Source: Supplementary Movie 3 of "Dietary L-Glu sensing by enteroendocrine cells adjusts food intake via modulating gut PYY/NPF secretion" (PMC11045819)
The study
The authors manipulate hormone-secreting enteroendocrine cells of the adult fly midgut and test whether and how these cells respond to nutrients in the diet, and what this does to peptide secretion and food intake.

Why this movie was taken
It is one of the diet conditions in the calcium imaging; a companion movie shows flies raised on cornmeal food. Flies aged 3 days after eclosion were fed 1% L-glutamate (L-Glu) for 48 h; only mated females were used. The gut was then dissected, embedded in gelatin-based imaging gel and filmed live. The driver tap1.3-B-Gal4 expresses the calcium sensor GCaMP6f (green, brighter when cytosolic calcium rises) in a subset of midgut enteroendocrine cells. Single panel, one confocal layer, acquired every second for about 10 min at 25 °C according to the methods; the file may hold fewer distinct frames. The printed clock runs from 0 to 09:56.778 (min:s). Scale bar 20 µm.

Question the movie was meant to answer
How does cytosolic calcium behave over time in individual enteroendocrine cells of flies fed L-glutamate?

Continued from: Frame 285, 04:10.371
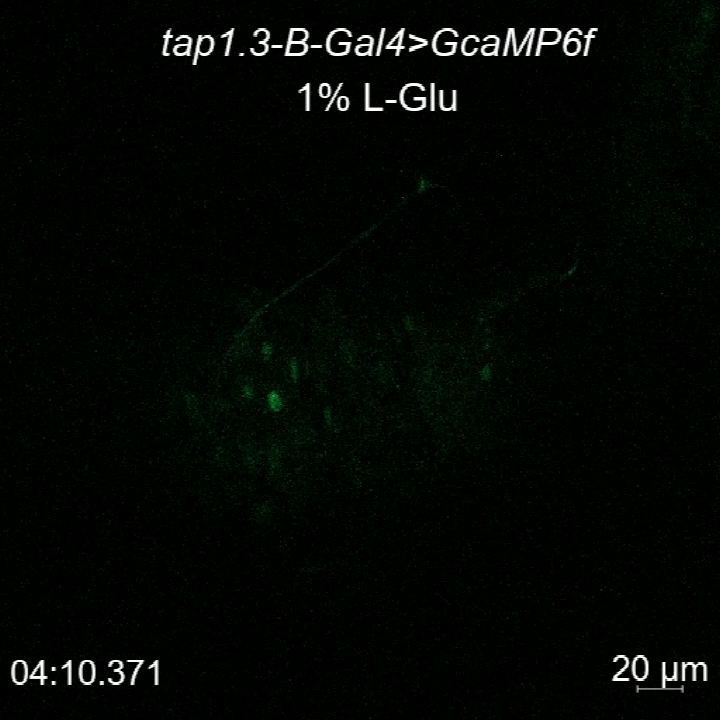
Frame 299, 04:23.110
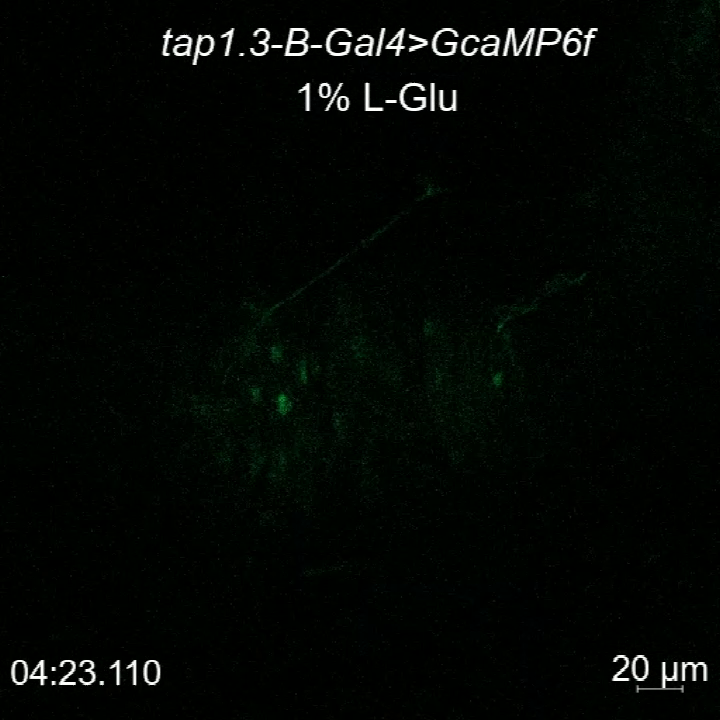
The sharply focused enteroendocrine cells stay quiet, with no new calcium transient over these 13 s. The central cell moves about 8 µm back away from the left-hand group and the branched strand reappears, nearly reversing the previous deformation, yet its GCaMP6f signal remains faint. This suggests that calcium clearance contributed more to its final loss than I allowed last time, although its exact depth may not have been restored. About 70 s after its second onset, the cell is still well short of the two-minute interval between its first two events, so its silence does not yet argue against another.

Two blurred round spots, one far below the left-hand group and one far beyond the branched strand, are strongest at 4:14.6. The second appears from nothing in one image step while the cells in focus move only about 1 µm, then fades over the next images. An abrupt rise and slower decay without matching movement resembles the sharp cells' transients, so these are probably labelled cells outside the confocal plane raising their calcium, although a depth change at the edge of the gut cannot be excluded. The back-and-forth deformation comes with no transient in the cells in focus, which again fits muscle activity that does not depend on their firing.

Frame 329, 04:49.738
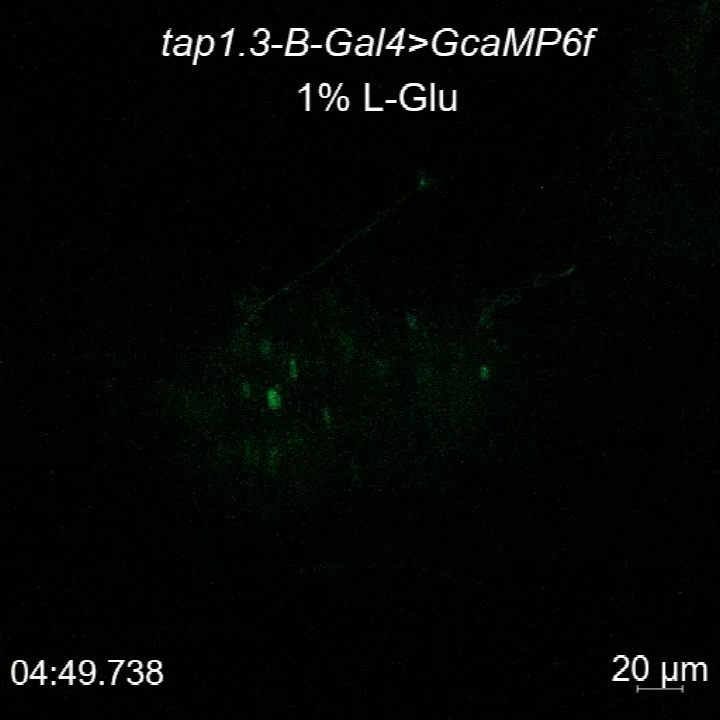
The enteroendocrine cells stay quiet for another 27 s, with no calcium transient like the earlier large ones. The central cell remains a faint spot about 95 s after its second onset, still short of its previous interval of just over two minutes. The upper left-hand cell has gone over three minutes since its peak without a visible repeat, and it weakens further at the end. Its single event therefore looks increasingly isolated rather than one beat of a fast cycle.

The large left-hand cell gains some GCaMP6f signal and looks more compact by 4:49.7, while the narrow cell and the faint cell below the group also become clearer. A small calcium rise in the large cell is possible. However, the narrow and faint cells also sharpened at 4:27 during a small leftward shift, then softened again, and now the tissue has moved 4–7 µm in the same direction as the branched strand weakens. Muscle-driven tilting through the confocal plane is thus more likely, especially as neighbours change in opposite directions.

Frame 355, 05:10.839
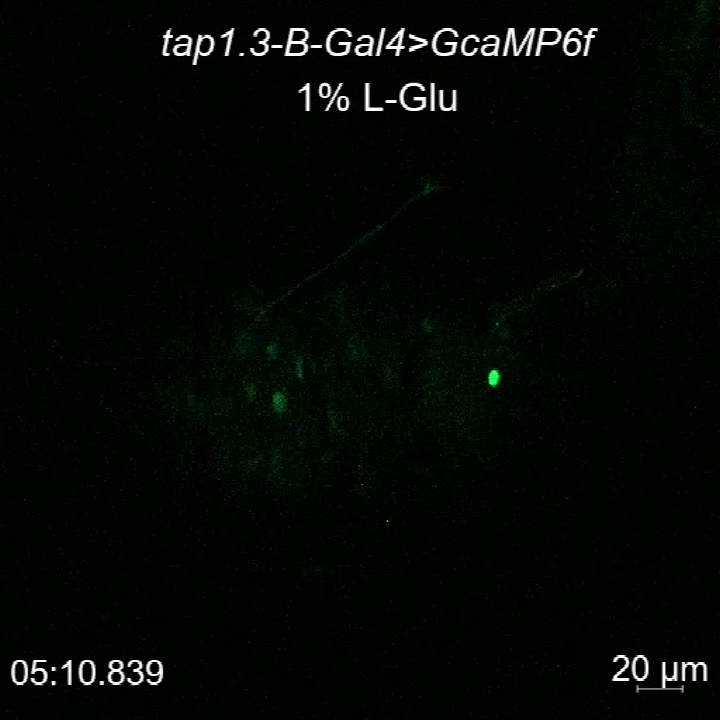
A third enteroendocrine cell now fires: the lower-right cell jumps to the strongest GCaMP6f signal in the field between 5:06.7 and 5:10.8, after remaining dim until then. The cell itself stays in place to within about 1 µm in this step, and although the branched strand thins, so depth changes a little, the cells lie almost exactly where they were at 4:58, when the long fibre was also in view and this cell was dim. Focus therefore cannot readily explain the jump, and rapid channel entry or store release is the better reading. How long calcium stays high is not yet visible.

No neighbour joins in. The central cell remains faint about two minutes after its second onset, approaching its earlier interval. The large left-hand cell loses its recent gain as the tissue shifts back, which fits a depth effect. The lower-right cell also began the movie bright and lost that signal between about 22 and 43 s, so this is probably its second high-calcium episode, nearly five minutes later.

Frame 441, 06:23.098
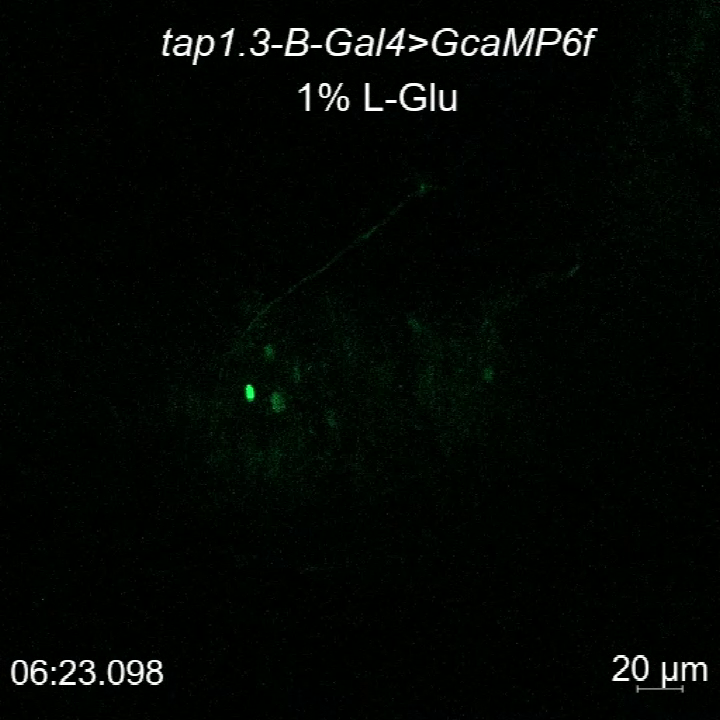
The lower-right enteroendocrine cell completes its calcium transient, and a little over a minute after that event began, a fourth cell fires. The lower-right cell keeps a very strong GCaMP6f signal to 5:23.4, at least 12 s, then declines in each image and is dim by 5:36.2. It stays dim when the tissue returns to almost its firing position at 5:57, so pumps and exchangers clearing calcium explain the loss better than focus. The sustained high signal and later decline resemble the central cell's events, suggesting a shared mechanism.

The small leftmost cell of the left-hand group is faint through 6:18.7 and near the display maximum one image later, at 6:23. It moves only about 1 µm, and the large cell some 12 µm away does not brighten, favouring channel entry or store release confined to one cell. Faint round blurs outside the sharply focused group also flash: one beyond the lower-right cell from 5:23 to 5:36, one below it from 5:45, and one far beyond the branched strand at 5:49–5:53. They are probably out-of-plane cells with raised calcium. The central cell remains faint over three minutes after its second onset, with no third event evident, so its two-minute interval was probably not a fixed period.

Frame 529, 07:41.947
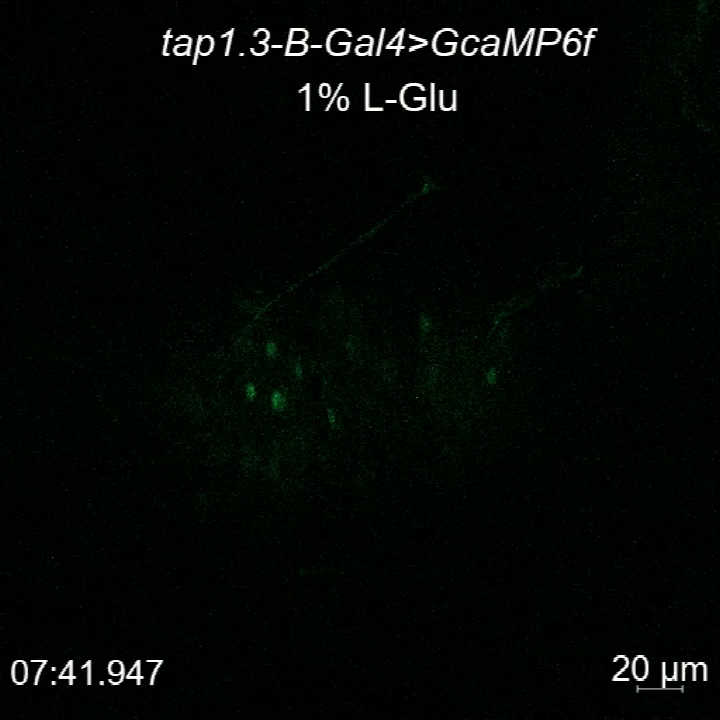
Three calcium transients overlap or follow each other closely, all in the left-hand group. The small leftmost enteroendocrine cell loses most of its GCaMP6f signal by 6:35.8, so its high calcium lasted less than about 20 s. In that same image the upper left-hand cell jumps to the strongest signal in the field without shifting much relative to its neighbours. It has lost most of this gain by 6:48.7 and is low at 7:01, consistent with calcium clearance. My view that its first event was isolated was wrong: it repeats after about five minutes, so it can recover and fire again, on a different interval from the central cell.

The leftmost cell then fires a second time. It is faint at 7:27.8 and by far the strongest cell at 7:33.2, then fades through 7:37 and is only slightly raised at 7:41.9. The tissue moves less than 1 µm at the onset, so this is calcium rather than focus. Its two onsets are only about 70 s apart, the shortest interval yet for a sharply focused cell.

The two cells firing here lie about 20 µm apart, and a paracrine signal could link their first overlap, but the upper left-hand cell does not answer the leftmost cell's second event and the large cell close to both stays steady. Independent triggering is therefore at least as plausible.

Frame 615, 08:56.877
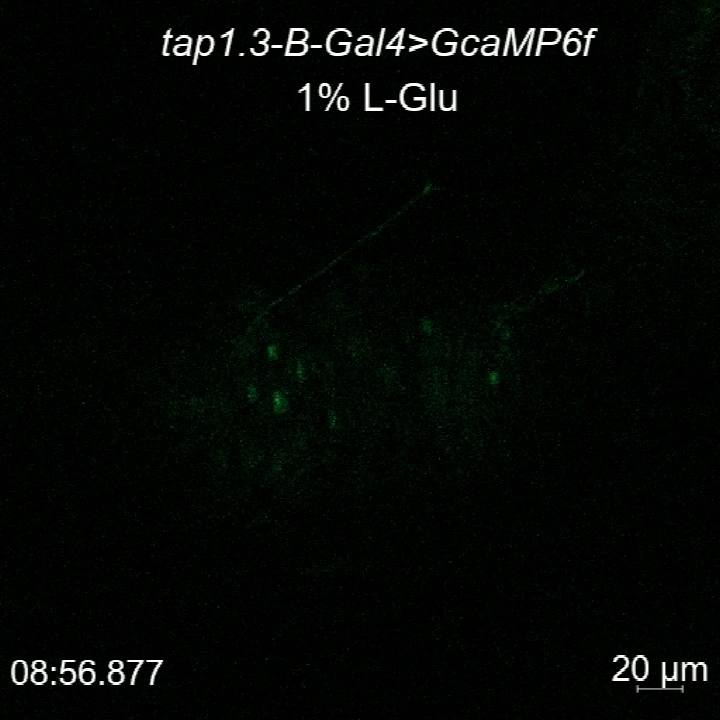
A fifth enteroendocrine cell fires: the upper right-hand cell, beside the branched strand, is not distinguishable at 8:17 and one image later, at 8:21, has the strongest GCaMP6f signal in the field. It peaks at 8:21–8:27, declines step by step, and by 8:44 has nearly faded, so its high calcium lasted less than about 27 s; a faint trace remains at 8:57. The cells barely move during the rise and the lower-right cell, about 20 µm away, does not brighten, favouring channel entry or store release within this one cell. It also began the movie bright, so this is probably its second high-calcium episode, some eight minutes later.

Diffuse round spots flash in the same half minute. The one near the long fibre appears at 8:31, holds to 8:40 and then decays, the one far below the left-hand group flashes at 8:13 and again at 8:31, and one far beyond the branched strand appears at 8:40. The first rises with almost no tissue movement and keeps a plateau like the sharp cells', so these are probably out-of-plane cells raising calcium. Their clustering around the sharp event could reflect a shared input or chance. The leftmost cell's signal returns to its low level early in this interval. The large left-hand cell shows no transient and the central cell stays low.

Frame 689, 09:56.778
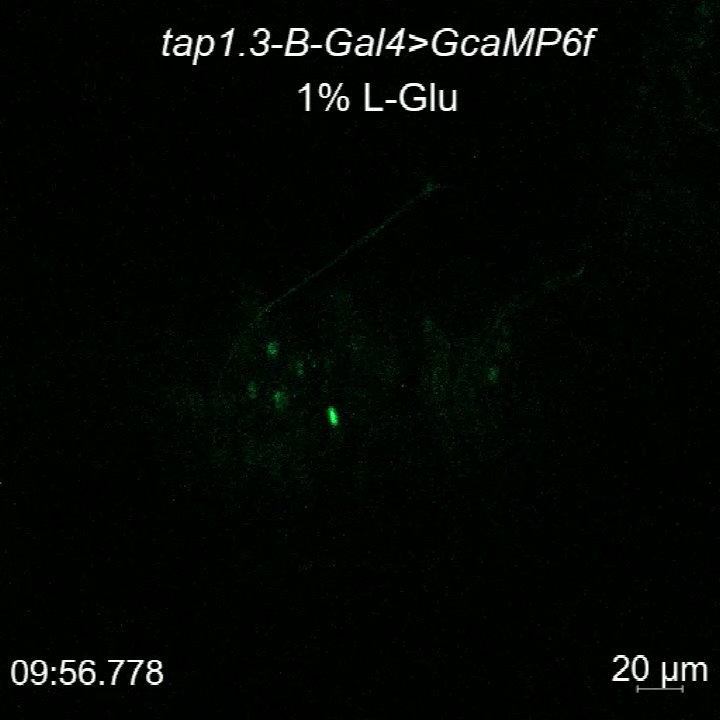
A sixth enteroendocrine cell fires as the movie ends. After more than a minute with no new large transient in the sharply focused cells, the faint cell below the left-hand group jumps between 9:52.4 and 9:56.8 to by far the strongest GCaMP6f signal in the field. It moves only 1–2 µm. The branched strand and the large cell some 25 µm away are slightly weaker than a few images earlier, so depth may have shifted a little, but that cannot readily explain so large a gain in one cell. Fast channel entry or store release is more likely; its duration is unseen.

This is probably the cell that faded over the first 17 s. If so, that fade was likely the end of an earlier calcium event, and over nine minutes separated the two.

Across ten minutes, the six cells that began bright later fire nine brief, large transients between them, one or two each, at irregular intervals, while the large cell shows none and slowly dims. That fits cell-by-cell triggering persisting after glutamate feeding. Attributing its sparseness to the diet needs the cornmeal comparison, and hormone release remains unmeasured.

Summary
Enteroendocrine cells in the gut epithelium release peptide hormones when cytosolic calcium rises; GCaMP6f reports that rise, not release. At the start six cells were bright and two neighbours weak. The bright cells dimmed within about 45 s, mainly through calcium clearance, since the tissue returned to earlier positions while they kept falling.

Each of those six cells then produced one or two large transients, nine in all: the central cell by 1:01.6 and again by 3:13, the upper left-hand cell at 1:38.5 and 6:35.8, the lower-right cell by 5:10.8, the leftmost cell at 6:23 and 7:33, the upper right-hand cell at 8:21, and the lower-edge cell at 9:56.8. Every rise took a single image step of 4–6 s. High calcium lasted at least 8–12 s in the central and lower-right cells, probably while entry or store release balanced clearance, and declines took about 5–25 s. Silences usually lasted minutes. The large left-hand cell showed no transient and slowly lost about a quarter of its signal, probably bleaching or drift. At least five blurred spots, probably out-of-plane cells, also flashed. Tissue also moved without transients, probably through visceral muscle.

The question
In this glutamate-fed gut, individual cells show sparse, large calcium transients, mostly one sharply focused cell at a time and without a fixed rhythm. Repeat intervals were about 70 s, just over two minutes and about five minutes; three cells fired only once after the start. The frames at 1:14 and 9:56.8 each show one cell near the display maximum among dim neighbours; 3:04.7 and 4:49.7 show quiet intervals in these cells. In the companion cornmeal movie, the two busiest cells fire eight or nine times in ten minutes, although others fire three times or fewer. In another group's midguts, imaged with a different driver, enteroendocrine cells averaged about 15 mHz, nearly one event a minute (PMC9450890); here the six cells average about 2.5 mHz. Less frequent firing after glutamate is therefore the direction these movies suggest, but one gut per diet, unmatched regions and coarser sampling here cannot prove it. Small changes are unreliable because of focus shifts, saturation may hide peaks, and images about 4 s apart may miss brief events.

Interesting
1. All six bright cells, and at least five out-of-plane spots, began high, faded within about 45 s and flashed again later, mostly singly. Chance overlap of such rare events is unlikely, so dissection, mounting or light onset may have activated them together. In the cornmeal movie only some cells start high, so the effect is not uniform. Moderately sure. Test: vary the delay before imaging, and stop and restart the illumination.

2. The large and narrow cells began weak and never clearly fired. They may be a different enteroendocrine subtype, or cells with another threshold. Low to moderate confidence. Test: stain peptides after imaging, add a calcium-independent red reference, and depolarise with high potassium.

3. The sharp transients share an abrupt onset, and the longer ones a plateau, followed by a slower decline, suggesting a self-reinforcing, nearly all-or-none mechanism. Moderately sure, though saturation may exaggerate the similarity. In another study, blocking gap junctions abolished these cells' oscillations although each cell oscillated singly (PMC9450890), so solitary firing does not rule out dependence on neighbours. Test: image faster in three dimensions at lower gain, while removing external calcium, knocking down voltage-gated calcium channels or the IP3 receptor, or blocking gap junctions.

